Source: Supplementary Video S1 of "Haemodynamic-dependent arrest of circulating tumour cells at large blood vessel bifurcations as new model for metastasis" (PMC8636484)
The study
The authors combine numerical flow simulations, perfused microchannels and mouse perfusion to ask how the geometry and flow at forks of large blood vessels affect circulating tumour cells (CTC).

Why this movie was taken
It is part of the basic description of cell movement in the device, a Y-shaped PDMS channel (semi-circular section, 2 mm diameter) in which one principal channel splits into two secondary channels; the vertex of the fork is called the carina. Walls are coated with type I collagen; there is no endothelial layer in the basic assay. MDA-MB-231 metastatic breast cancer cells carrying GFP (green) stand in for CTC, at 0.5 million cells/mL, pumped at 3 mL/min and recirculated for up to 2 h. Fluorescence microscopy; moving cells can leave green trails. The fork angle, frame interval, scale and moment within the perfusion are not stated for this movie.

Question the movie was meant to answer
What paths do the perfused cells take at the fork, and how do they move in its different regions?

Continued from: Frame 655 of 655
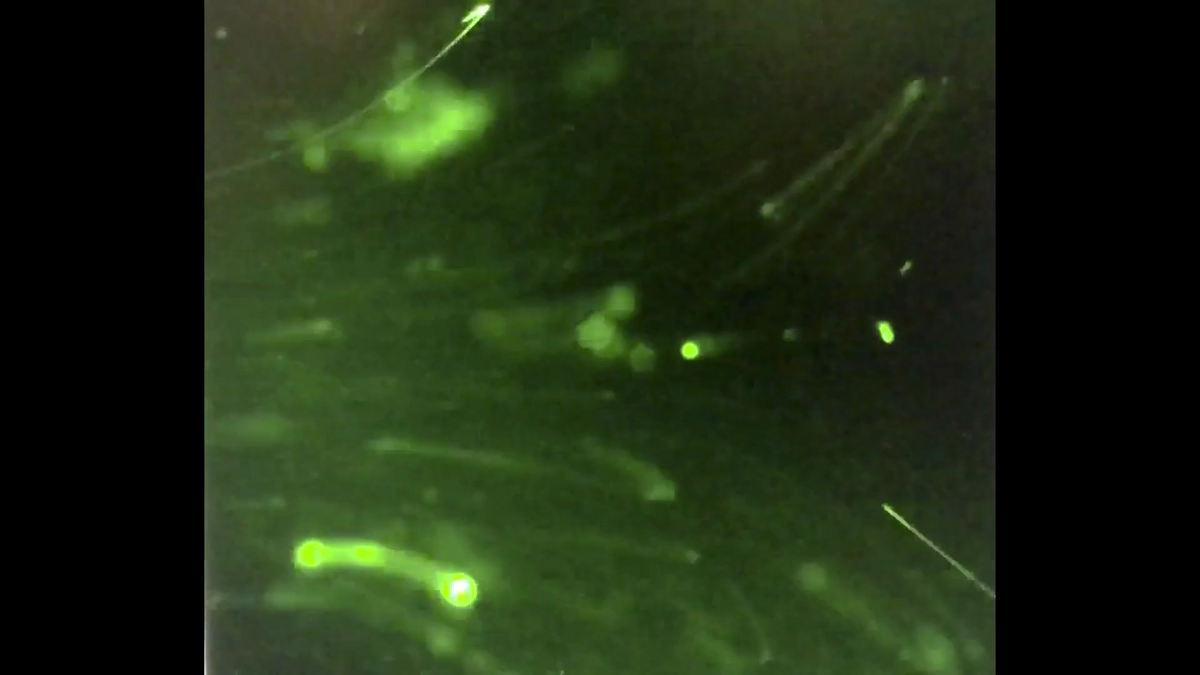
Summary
GFP-expressing breast cancer cells are carried through a collagen-coated fork where the stream divides at the carina, and only a few are held. The card lasts until about frame 77. An annotated still then runs to about frame 203; it is a copy of the live view near frame 268, so it is not an earlier moment. Live motion covers only frames 203–655.

Throughout the live part the flow surges and reverses, probably driven by the pump; the side clumps make roughly 50–60 apparent swings. Mobile cells shuttle near the midline or sweep in arcs into and out of both branches. The carina cell, the round cell upstream, the blurred pair and two fainter spots keep their places from start to end, so attachment is likely. No bright cell is captured, released or seen to spread. One faint speck stays on the carina's flank from about frame 441, but a fainter signal had been there before. Two side clumps persist, swinging in step. The frame interval is unknown, so speeds cannot be given.

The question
The movie answers much of this. Off-axis cells follow curved paths into either branch, and midline cells of the principal channel move along nearly straight lines. Cells that reach the carina are diverted along its flanks: one into one branch (frames 221–231), another into the other after doubling back (frames 243–251). The still's picture of central cells turning back is thus only partly right: they do reverse there, but cells reverse elsewhere too, so the pulse explains it more simply, and these two go on into a branch. Strokes shorten toward the vertex: the longest tenth of trails exceed about seven cell widths on the upstream midline, five in the branches and under four beside the carina. A speck creeping off the vertex (frames 555–581) also fits slow fluid there. The movie does not show how the bright held cells arrived, their depth or their bonds, and long exposures favour slow, bright cells.

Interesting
First, most held cells lie close to the fork's midline, some well upstream of the carina, and their differing focus suggests different depths. Cells on the dividing streamline may drift aside least and meet the wall most often. I am moderately sure of the alignment but not of the cause; there are few cells, and at least two mobile cells that came close to the carina were not caught. Simulated tumour cells in microvessels also adhere more at forks (PMC7928530), in much smaller vessels with red cells. The bond is open too: in a static assay MDA-MB-231 did not adhere well to collagen (PMC3146943). Mapping arrests in many devices, with depth imaging, steady versus pulsed flow, and integrin block, would test it.

Second, hairpin limbs do not overlap, so mobile cells do not retrace their paths. Each pulse may shift cells sideways or in depth, giving extra chances to reach the wall. The separation is clear, its effect on arrest a guess. High-speed 3D tracking with and without a pulse damper would help.

Third, the two side clumps stay for about 450 frames, lie at nearly mirror positions across the midline, and swing in step (correlation about 0.85) while wandering slowly. Chance tethers would not be expected to mirror each other, so paired slow or recirculating regions may be collecting cells. The mirroring and persistence are clear, the cause unsure. Tracer beads, a second device, and nuclear and E-cadherin staining with DNase treatment could separate a flow trap from a tethered cluster.

